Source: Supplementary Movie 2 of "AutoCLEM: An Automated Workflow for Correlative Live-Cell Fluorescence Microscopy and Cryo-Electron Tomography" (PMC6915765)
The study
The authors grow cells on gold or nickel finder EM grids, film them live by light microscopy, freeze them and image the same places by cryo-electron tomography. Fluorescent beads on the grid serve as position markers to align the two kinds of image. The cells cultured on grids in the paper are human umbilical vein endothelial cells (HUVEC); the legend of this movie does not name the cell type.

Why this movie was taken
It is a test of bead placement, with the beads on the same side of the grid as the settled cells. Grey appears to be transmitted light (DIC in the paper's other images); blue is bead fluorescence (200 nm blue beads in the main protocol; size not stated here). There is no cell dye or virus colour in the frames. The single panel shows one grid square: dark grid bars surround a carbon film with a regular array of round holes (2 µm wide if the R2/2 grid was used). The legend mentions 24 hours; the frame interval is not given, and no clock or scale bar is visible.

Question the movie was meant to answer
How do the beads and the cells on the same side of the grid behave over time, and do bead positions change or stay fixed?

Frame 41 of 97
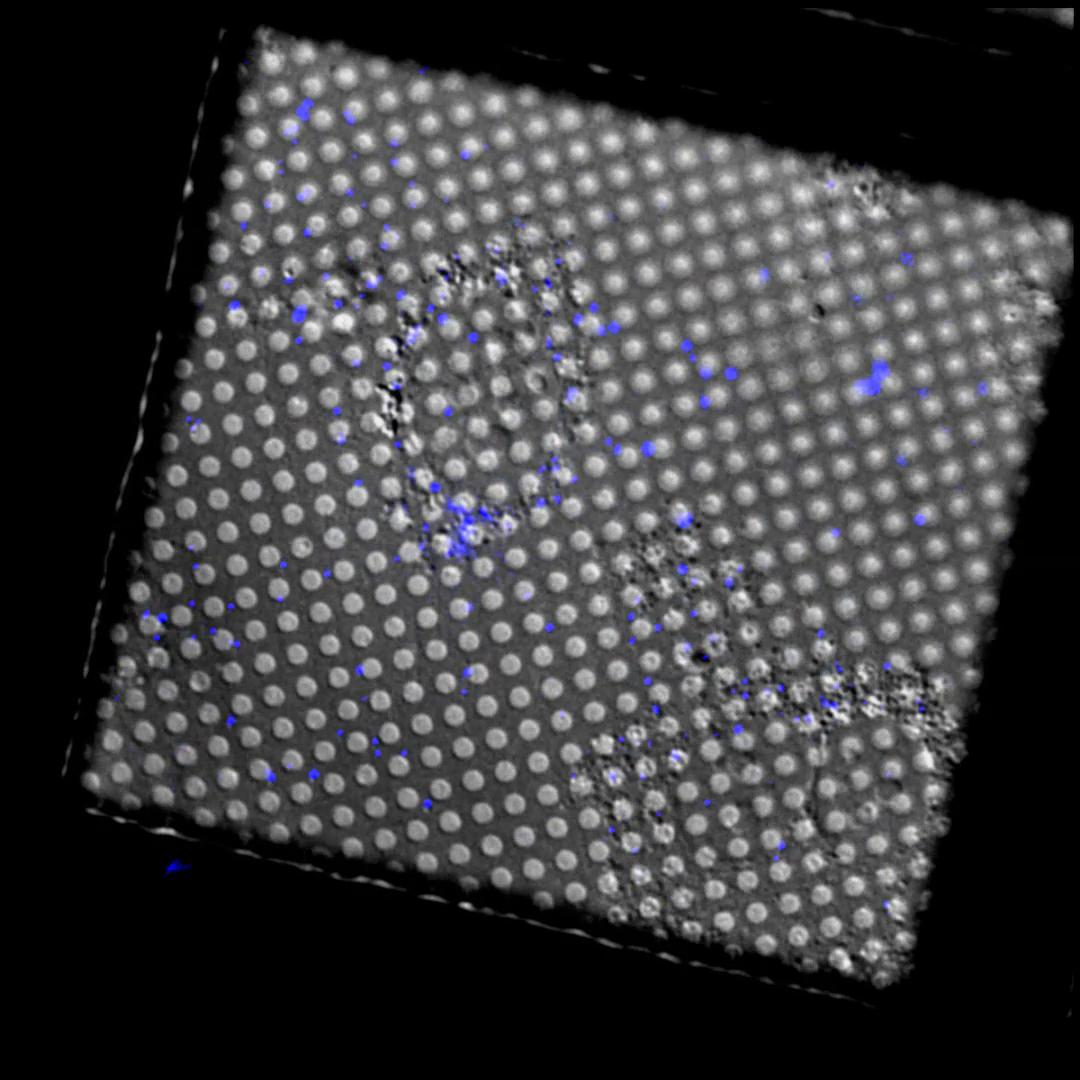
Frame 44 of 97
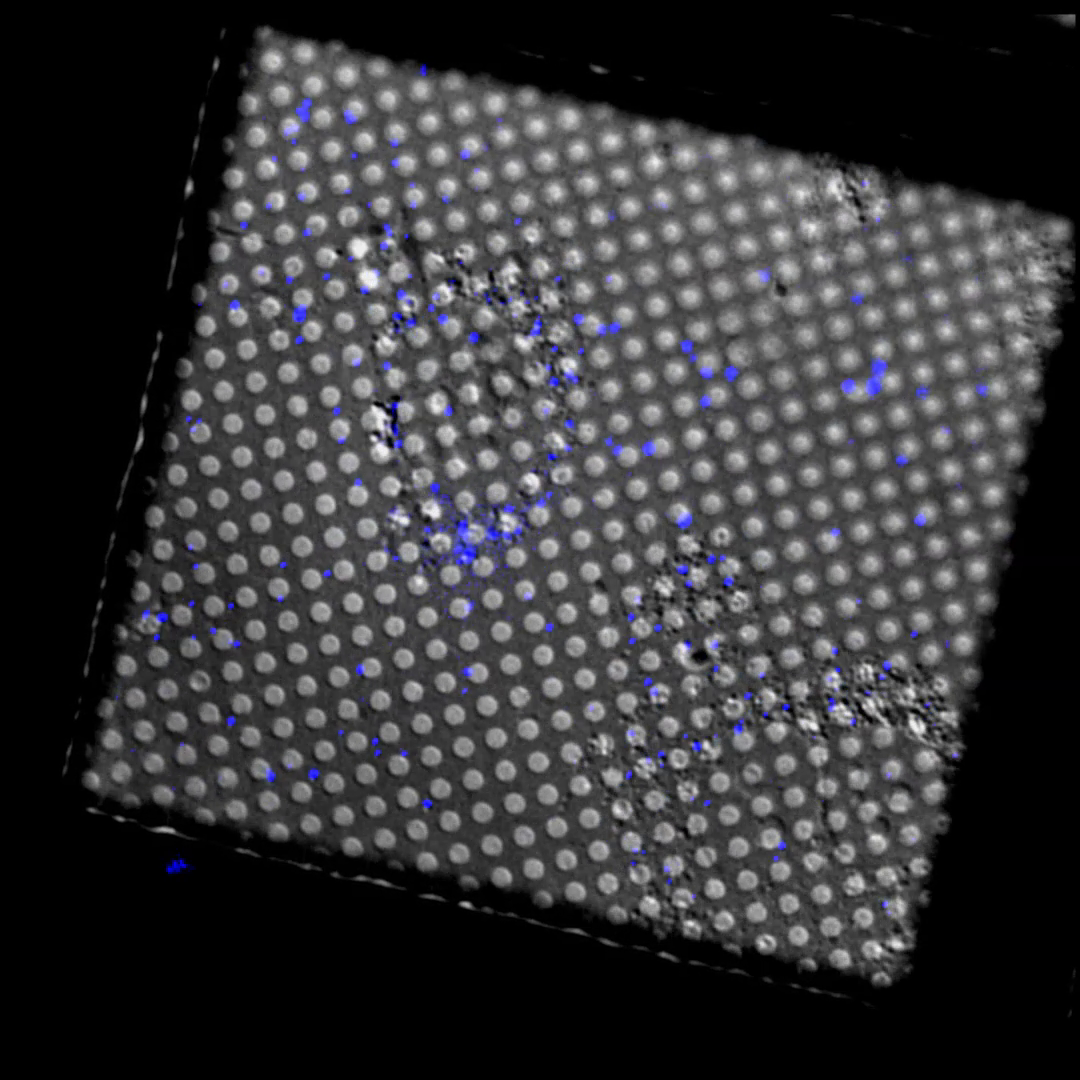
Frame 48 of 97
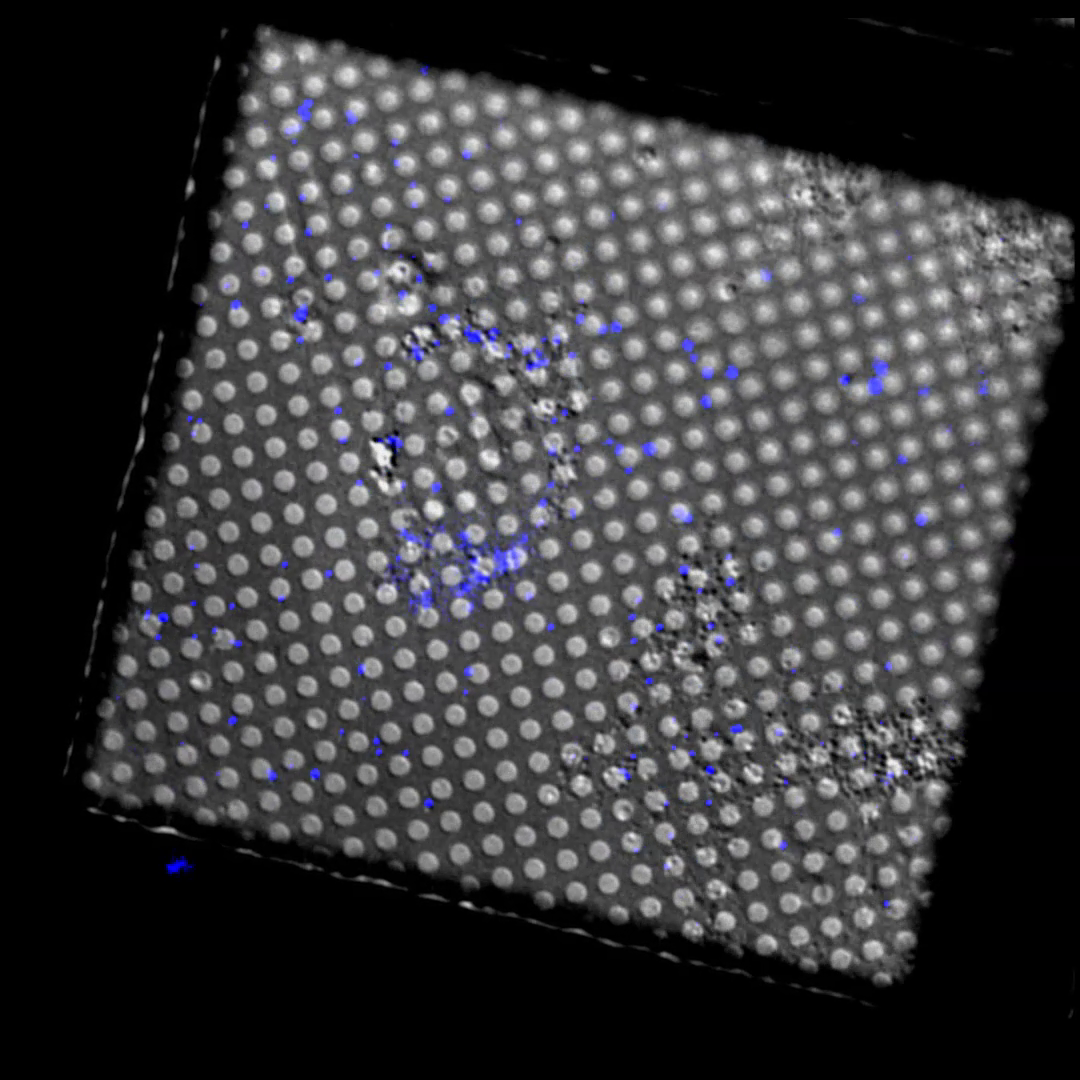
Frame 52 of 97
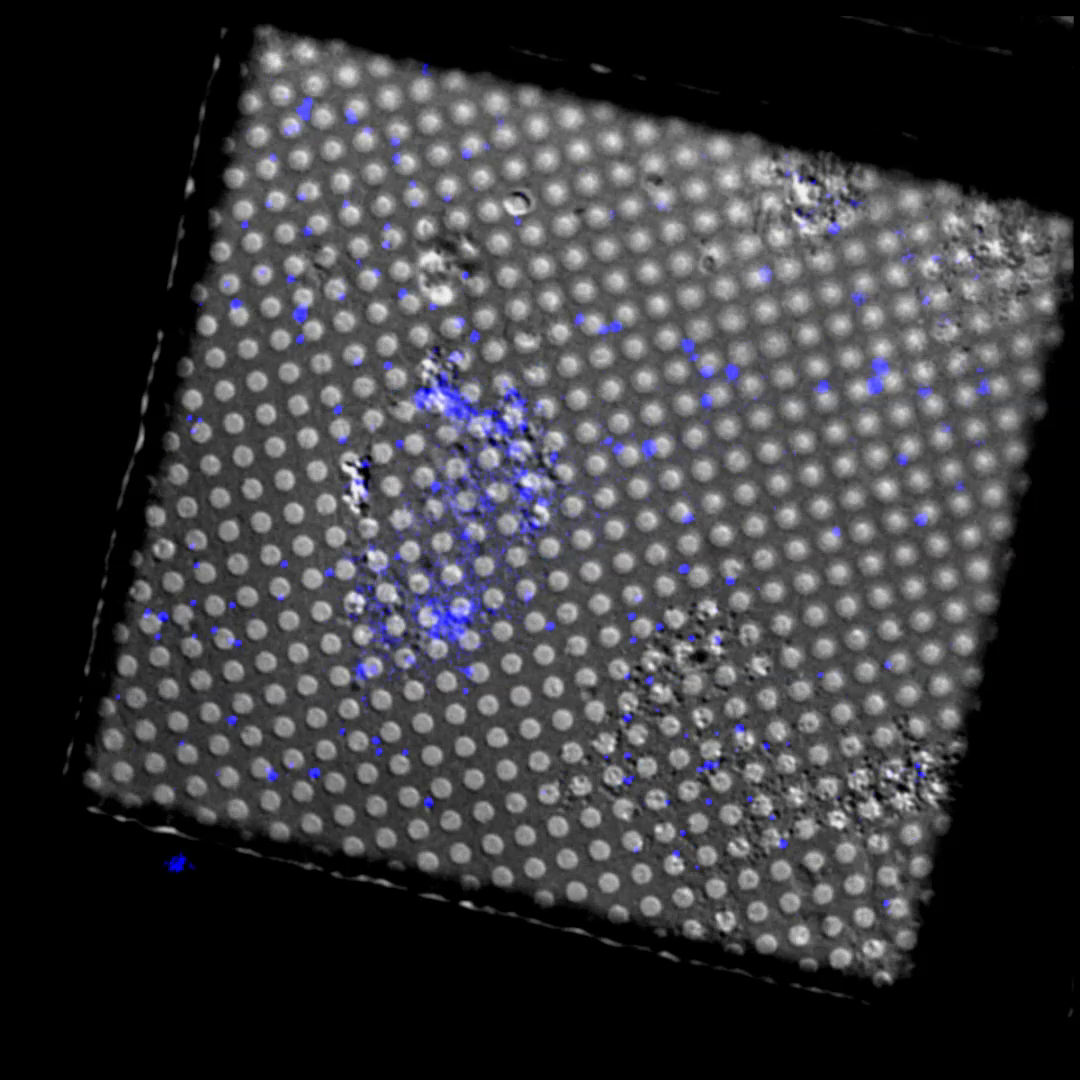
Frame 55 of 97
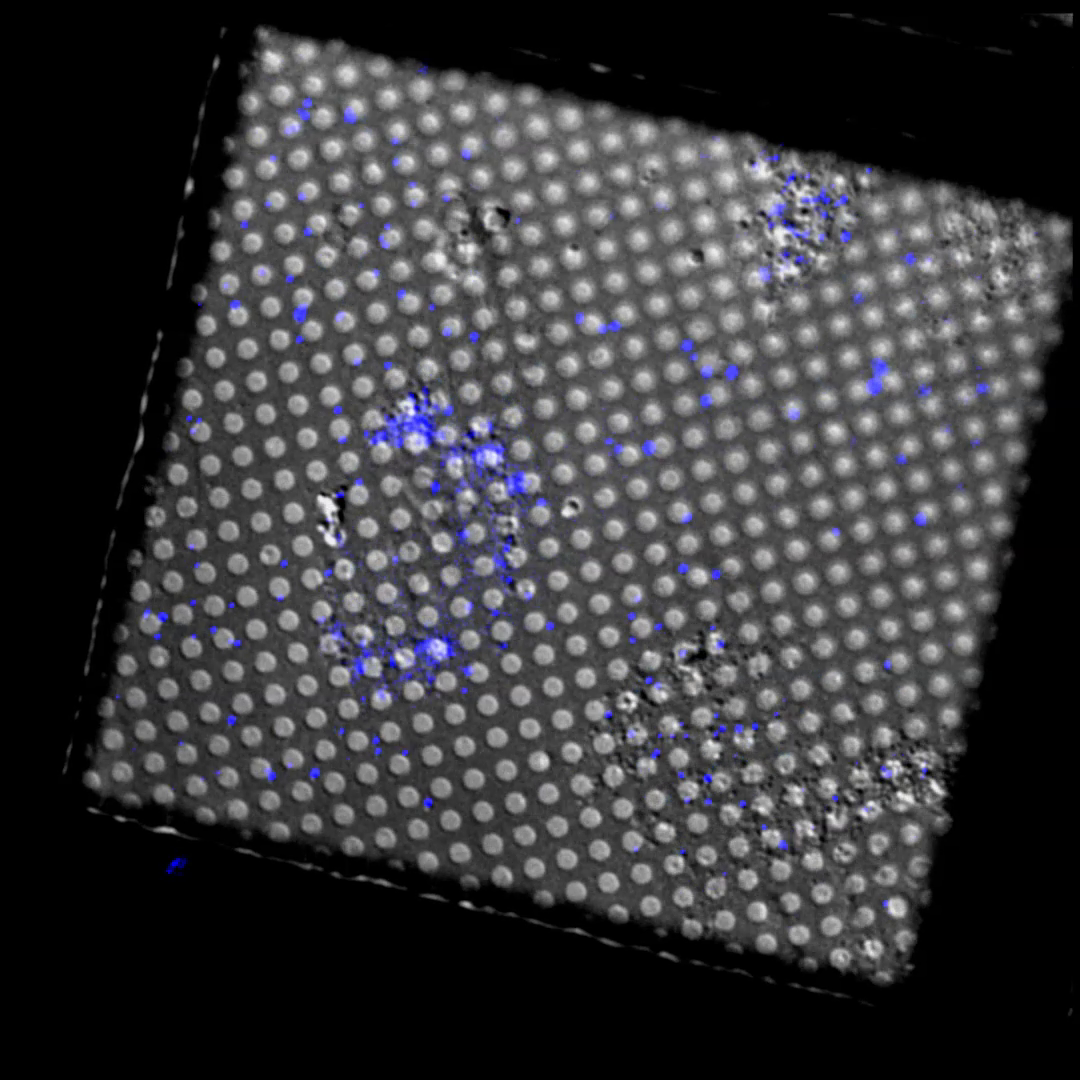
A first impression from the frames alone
The newcomer's rear patch seems to become a separate, almost bead-free vacuolated body that outlasts the cell's departure. Frames: the lagging granular patch carries beads at about 36-39. By 44-47 beads have gathered at the adjacent corner of the organelle ring. The patch then becomes a bead-poor, refractile body (48-53). It can be followed from sheet to sheet on open film while the newcomer moves away (55-69). It shifts in its own direction, and its granular part is gone at 90, leaving a rounded companion body. The notes treat the tail and the later vacuole-like bodies separately; this links them. Inference: the cell may unload the tail before shedding or abandoning it, or the body may be a persistent vacuole cluster under an unseen lamella. Skipped frames mean continuity is not proven.

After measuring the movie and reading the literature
A round passenger body, not a shown tail
What looked like a crawling cell's tail turning into a left-behind body is, in the one case seen, a ball about 7 micrometres wide that is already round when first seen, loses a few beads, parts from the cell and vanishes between two frames.

What cannot be tested comes first. The movie has no membrane, nuclear or death dye and no depth, and the grid bar hides where the object came from. Its identity, its carrier and its origin are open. All of this rests on one body in one movie; the only other movie cannot show it.

The reader's link between the rear patch and the later body on open film holds. With the hole array subtracted, one smooth dome about 7 um wide is found in 54 of 54 frames from 35 to 88 by four independent templates, all above the highest of 53 random-place searches. Frames 33-34 show it at the bar by eye, but the match there is not clearly above chance.

The reader's change of a tail into a shed body is not shown. The object is already a dome in its first clear frames and keeps its outline. From about frame 48 it goes its own way: its distance from a refractile streak in the cell rises from 17 um to 31 um at frame 55 and 44 um at 88.

Some measurements go against my reading. The body stays 15-17 um from that streak from 36 to 48, as a part of the cell would; the ring centre suggested catching up, so that claim is narrowed. Moving beads are with it in 12 of 14 frames from 34 to 47 and in 2 of 41 afterwards, so the bead loss is real, small, and timed to its closeness to the ring. Fixed beads at that corner prevent a claim of transfer. Neither step correlation nor a texture map shows a common sheet.

The body is lost between frames 88 and 89, while holes and fixed beads remain equally sharp. The small sphere left over arrived separately at frame 52.

The best reading, about even odds, is debris or a dead-cell fragment riding on thin endothelium, then lifting off. The paper says these cell edges are too thin for DIC, and its dye images show broad spreading, so the film may not be open. A pinched-off part of the newcomer remains possible at about one in five.

The paper's stills of this movie (Fig. S3) and its text report bead uptake only. The nearest opened paper describes apoptotic HUVEC rounding and detaching; migrasomes and surface transport are also known. What is new is a single unexplained event, of low interest.

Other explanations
1. Part of the newcomer, pinched off or abandoned (about 20%, raised after). For: enters just behind the cell, fixed distance from the streak to 48, moving beads in 12 of 14 frames then 2 of 41. Against: already a dome at first clear sight; no pinching seen; few beads, and some of the neighbouring ring-edge beads are fixed on the film.
2. Vacuole cluster in an unseen lamella (about 12%). For: invisible cell edges, faint loops beside the body. Against: whole-body loss in one interval.
3. Small living cell or motile fragment (about 12%). For: net 34 um, path 81 um. Against: no lamella or nucleus seen, but DIC may miss them.
4. Artefact of drift, focus or display (about 3%). Drift at most about 3 px; focal plane steady at 88-89. The remainder is undetermined.

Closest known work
Nearest: PMC12528690 (opened, passages): apoptotic adherent cells, HUVEC included, round up, detach and leave membrane footprints; same rounding and detachment, but no death marker here and this body travels.
PMC9950420 (opened): migrasomes of up to several um form on retraction fibres; similar scale, but here the body is whole when first clear and moves about 18 um in nine frames.
PMC5299216 (opened): objects on the lamellipodium surface are carried rearward by actin flow; a possible carrier, shown for beads.
PMC4859537 (opened): HUVEC take up bacteria in a phagocytosis-like way and cites uptake of apoptotic particles by liver endothelium; uptake of this body is not seen.
PMC6915765 (source; opened): bead uptake only.
PMC10563152 (abstract only): label-free detection of apoptotic bodies.
Left as new: only this single event on an EM grid; no new mechanism.

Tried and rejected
My first claim that the body 'catches up' with the cell: narrowed, since it holds for the ring centre (23.6 -> 17.9 um) but not for the streak (17.3 -> 16.7 um). Focus shift as the cause of the loss: not supported. Stage drift as the cause of motion: rejected. Transfer of beads to the ring: not shown; timing fits, but fixed beads lie there and the 42 px disc touches the ring, so the 28 px count is used. Companion as remnant: rejected. Common carrier by step correlation: no support. Lamella by texture map: inconclusive.

